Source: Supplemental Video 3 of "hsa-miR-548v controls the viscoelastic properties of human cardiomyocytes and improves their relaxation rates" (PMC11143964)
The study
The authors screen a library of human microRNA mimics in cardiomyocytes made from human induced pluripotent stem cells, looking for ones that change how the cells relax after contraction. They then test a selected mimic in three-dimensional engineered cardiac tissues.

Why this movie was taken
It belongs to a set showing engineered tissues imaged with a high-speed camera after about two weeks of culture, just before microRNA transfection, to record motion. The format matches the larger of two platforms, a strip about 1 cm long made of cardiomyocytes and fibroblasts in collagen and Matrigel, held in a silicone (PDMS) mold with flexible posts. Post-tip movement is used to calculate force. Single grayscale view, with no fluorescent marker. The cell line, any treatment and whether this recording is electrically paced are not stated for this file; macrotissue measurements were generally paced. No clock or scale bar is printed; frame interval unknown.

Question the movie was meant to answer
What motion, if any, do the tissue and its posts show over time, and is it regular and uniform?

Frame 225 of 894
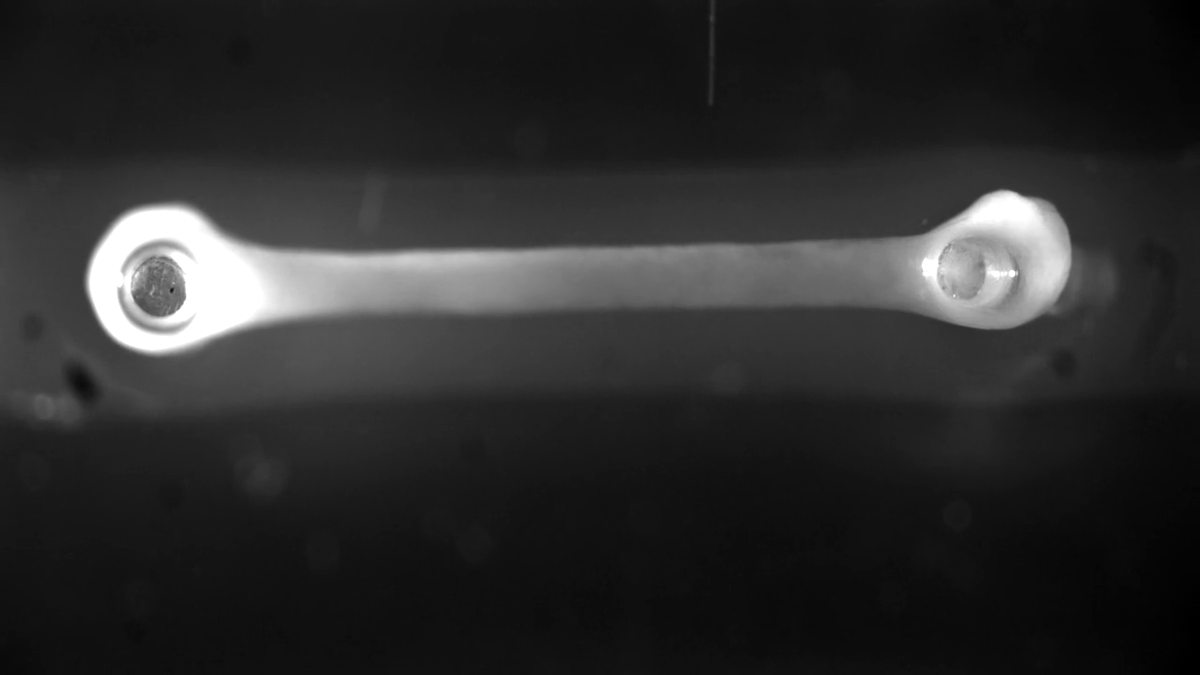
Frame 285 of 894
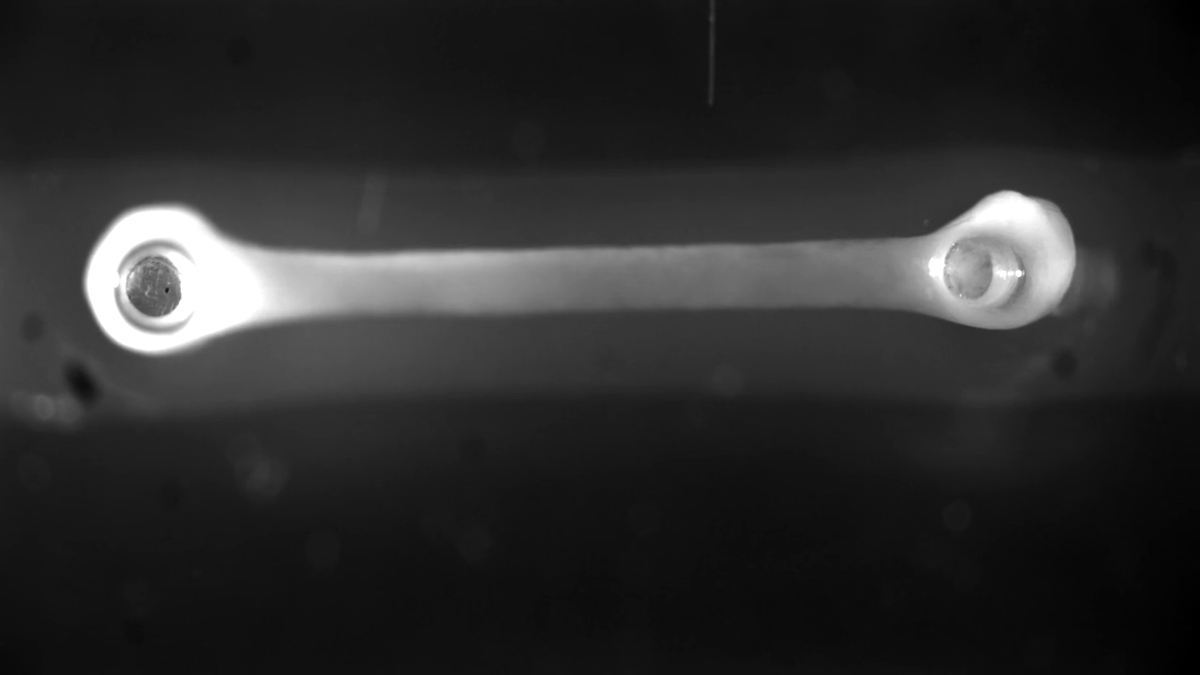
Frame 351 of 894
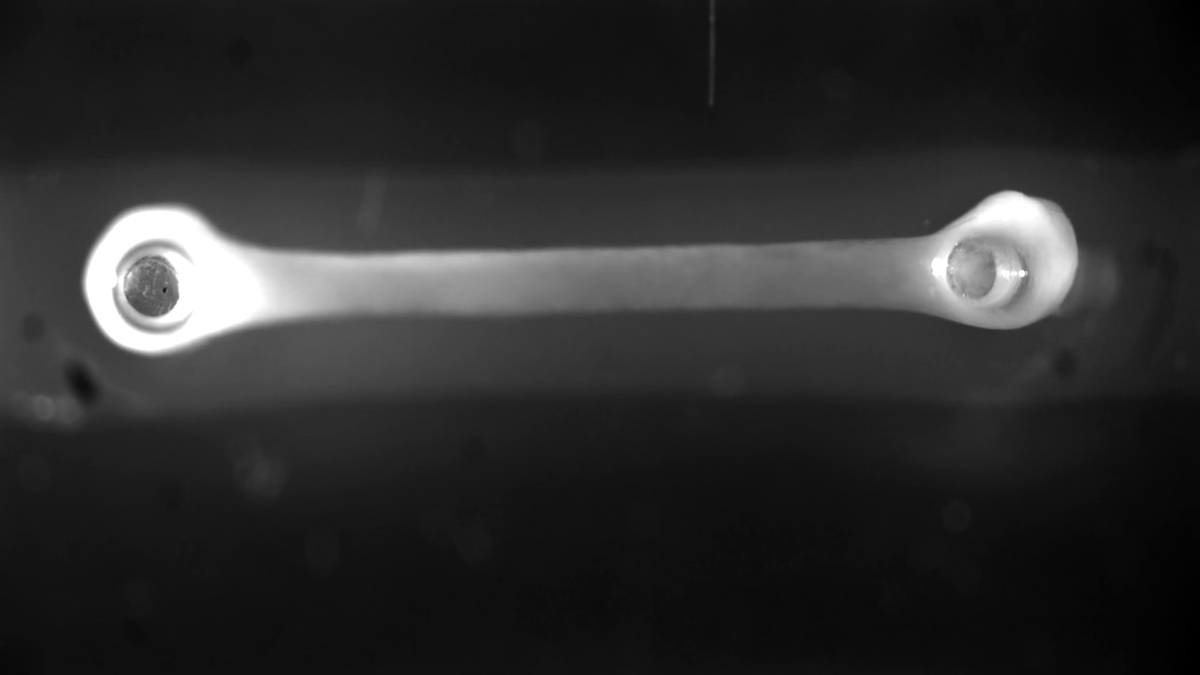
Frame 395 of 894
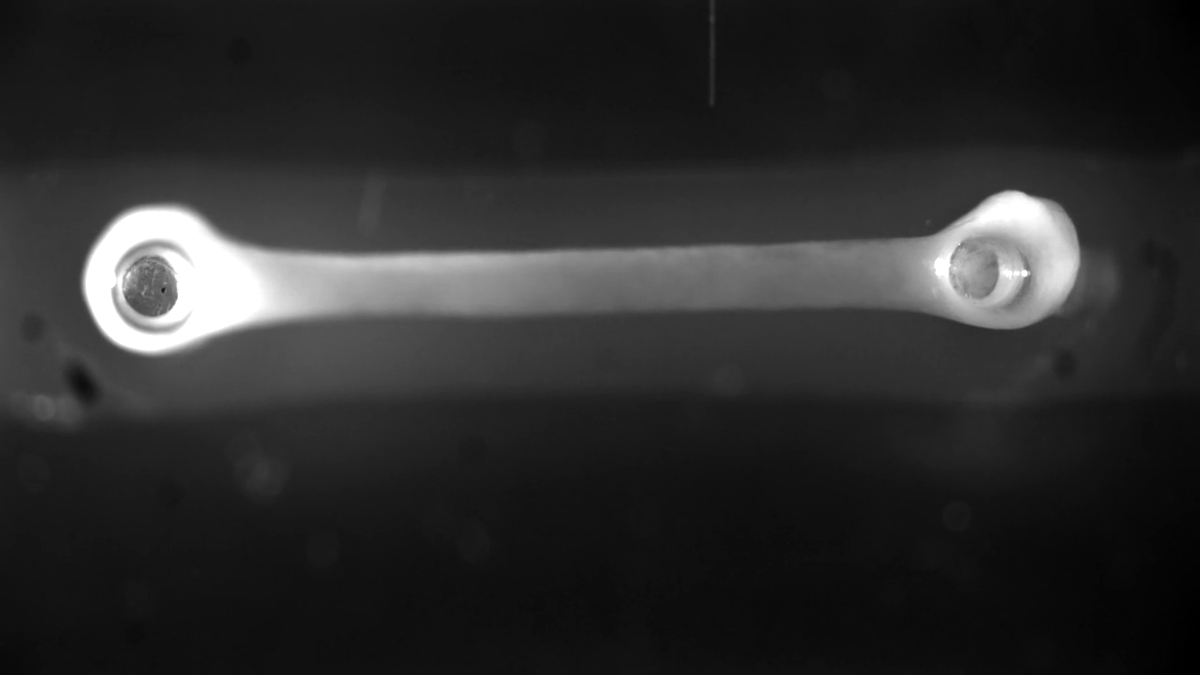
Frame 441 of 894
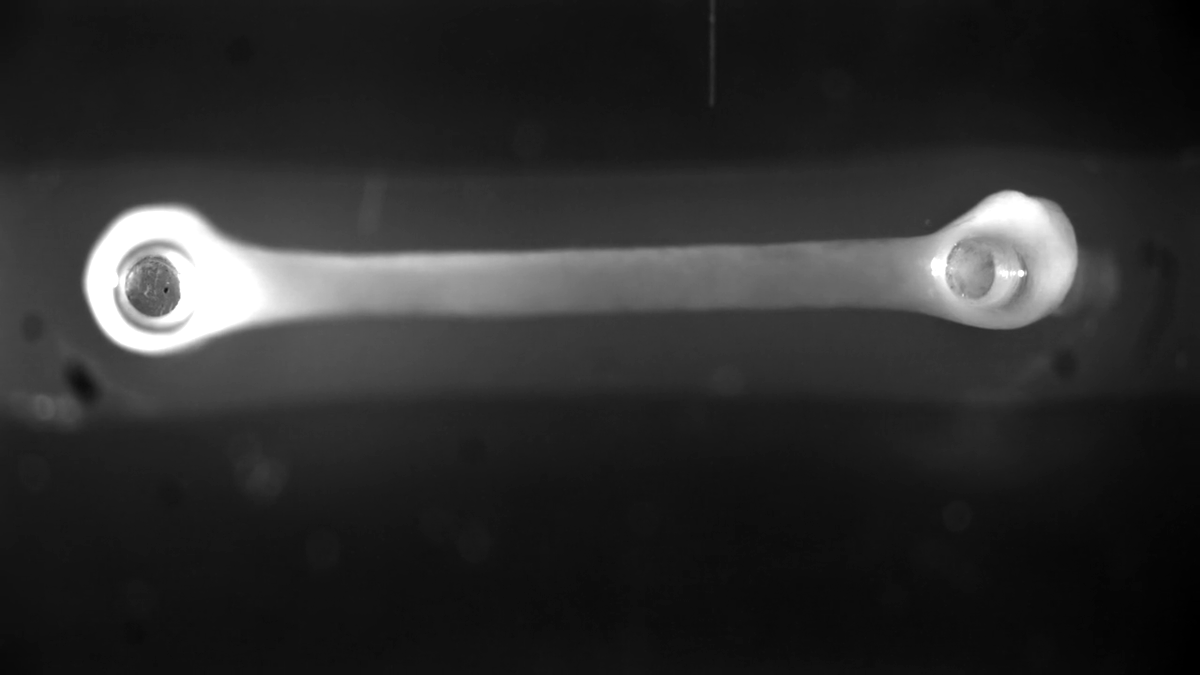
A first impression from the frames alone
Beats that come off schedule also activate the strip in the opposite order. Seen (motion tracking in the notes): in beats 4, 9, 12 and 13 (onsets near 216, 543, 754, 810) the shaft beside the opposite post leads by about 2-5 frames. In the other clearly recorded beats the ends are level, or the off-centre end leads by up to 2-3 frames. These four beats have intervals of about 62, 60, 79 and 56 frames, against a usual 65-67. Timing and order are separate measurements, so their agreement is harder to dismiss than either alone. Inference: a second initiation site near the opposite post sometimes takes over. Another reading is that the usual near-level beats are field-stimulated and the sequential ones are spontaneous. Lags are only a few frames and motion is mechanical, so passive pulling between segments could distort them.

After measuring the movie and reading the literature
Off-beat contractions start from the strip's other side
In one lab-grown strip of human heart muscle, 4 of 13 beats, all early or late, shorten first right of centre instead of left of centre, which suggests (but does not prove) that a second pacemaker site sometimes takes over.

First, what could not be tested. The file carries no voltage, calcium or stimulus record, and the paper has no second strip movie. Everything below concerns one tissue, and electrical order is inferred from mechanics.

A strip of human stem-cell heart muscle pulls two flexible posts together. The first reader said that four beats which come off schedule also activate the strip in the opposite order.

The two classes are real. I split the strip at a textured patch and measured shortening on each side. In 9 of 13 classified beats the left part shortens level with or just ahead of the right. In 4 of 13 (beats 4, 9, 12, 13) the right leads by 1.8-3.6 frames; by peak all look alike. The middle first swings right, then left. The shaft outline, which needs no texture, agrees, though by only hundredths of a pixel between the closest beats. A second reference frame gives the same classes, and no frames are duplicated.

The first reader placed the early site at the wrong end. The shaft by the left post moves early because it is dragged rightward. In 3 of 4 odd beats the first part to shorten is right of centre; beat 9 is intermediate. One small observation runs the other way: the left post tip leads by a fraction of a frame in three odd beats.

Timing agrees, imperfectly. Six of 13 beats are off schedule and 4 of these are reversed; none of the 7 on-schedule beats is. Beats 2 and 14 are off schedule but ordinary. Permutation p is 0.025-0.073 over all beats and 0.004 without beat 2, which I dropped after seeing that the movie's opening is stretched in time; the graded correlation fails with it included.

The likeliest cause, untested, is two competing spontaneous pacemaker sites. After two isolated early beats the rhythm restarts with a normal interval, unlike a fixed-rate stimulator; the third return was longer. Intermittently captured pacing remains possible, since the paper's plot shows imperfect capture.

The odd beats show lower peak contraction and relaxation speeds (17% and 10%, both p=0.028, uncorrected, overlapping), but half-width and relaxation time do not differ. One-ended pacing is known to reduce force, so the direction is plausible, no more.

The paper does not show this. Jumping pacemaker sites with linked intervals are known in cultured sheets, and triggered beats from a single head have been mapped in engineered tissue. This is a new example of a known behaviour, read mechanically in one unlabelled strip.

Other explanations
(1) Ordinary beats field-paced, odd ones spontaneous (about 0.18). For: ordinary beats are nearly simultaneous; macrotissues were generally paced; Suppl. Fig 3D shows mean beat rate above pacing rate at low settings with wide SD, so capture is imperfect. Against: fixed-rate pacing should hold a grid through an early beat, but 2 of 3 return intervals are a normal cycle. Manual or triggered pacing not excluded. No stimulus record, so this cannot be settled here.
(2) One pacemaker with intermittent block or changing exit route (about 0.08): could explain late beat 12; needs something more for three early beats.
(3) Passive pulling only, no change in order (under 0.02 for the class difference; it does explain the first reader's end assignment). It cannot reverse which segment shortens first.
(4) Tracking, compression or drift (under 0.02). Static spots track with 0.23-0.25 px SD (a weak control, lowest correlation 0.94); the class difference at the patch is 1.6-3.7 px at +2 frames, and another reference and the outline agree. Low texture biases absolute amplitudes near the left collar.
(5) Second site at the LEFT (opposite) post, as first written (about 0.03): contradicted by segment shortening and width. In its favour only: the left post tip leads by 0.2-0.6 frame at 10% in beats 9, 12, 13 and is level in beat 4, while the right leads in ordinary beats. Unexplained.

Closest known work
Nearest: PMC9541716 (opened): murine ventricular cultures; site of origin switches often and inter-beat interval correlates with change of activation pattern. Same link of timing and origin; differs in species, 2D, electrical readout, and there larger shifts go with LONGER intervals, whereas 3 of 4 here are early.
PMC8920264 (opened): pacemaker region jumps across stem-cell cardiomyocyte monolayers, with a transitional beat at two corners (compare beat 9). 2D, electrical.
PMC9135279 (opened): software for such translocations.
PMC8828044 (opened): human engineered tissue paced from one end shows an end-to-end calcium wave and less force than field pacing, and expects some dyssynchrony in spontaneous beats. Imposed, not beat-to-beat.
PMC13710728 (opened): voltage/calcium mapping of human engineered tissue; triggered beats from one head, sometimes colliding with the other's waves. Closest geometry; acquired long-QT condition.
PMC13492994 (opened): brightfield strain and synchrony metrics in microbundles; passages read show no per-beat reversal tied to interval.
PMC4452796 (search result only): monolayer stability on PDMS.
Left as new: a per-beat reversal of mechanical order, matched to timing, read from an unlabelled brightfield movie of one strip.

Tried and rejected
Small-window tracking with one reference: drifted in low-texture regions, replaced by per-beat references and one textured patch. Post-tip lag as the measure of order: sub-frame and of opposite sign to expectation, not used. Fixed-period grid: residuals up to 5 frames. Continuous correlation of lag with interval deviation: Spearman 0.30, p=0.33 over 13 beats; 0.65, p=0.02 over 12 without beat 2, so the graded form fails unless the distorted opening is excluded. Beat half-width, rise and relaxation time: no class difference. Ring movies as a repeat: order not measured. Not run: other split positions as a formal test, classification of beat 1, full-rate frames.

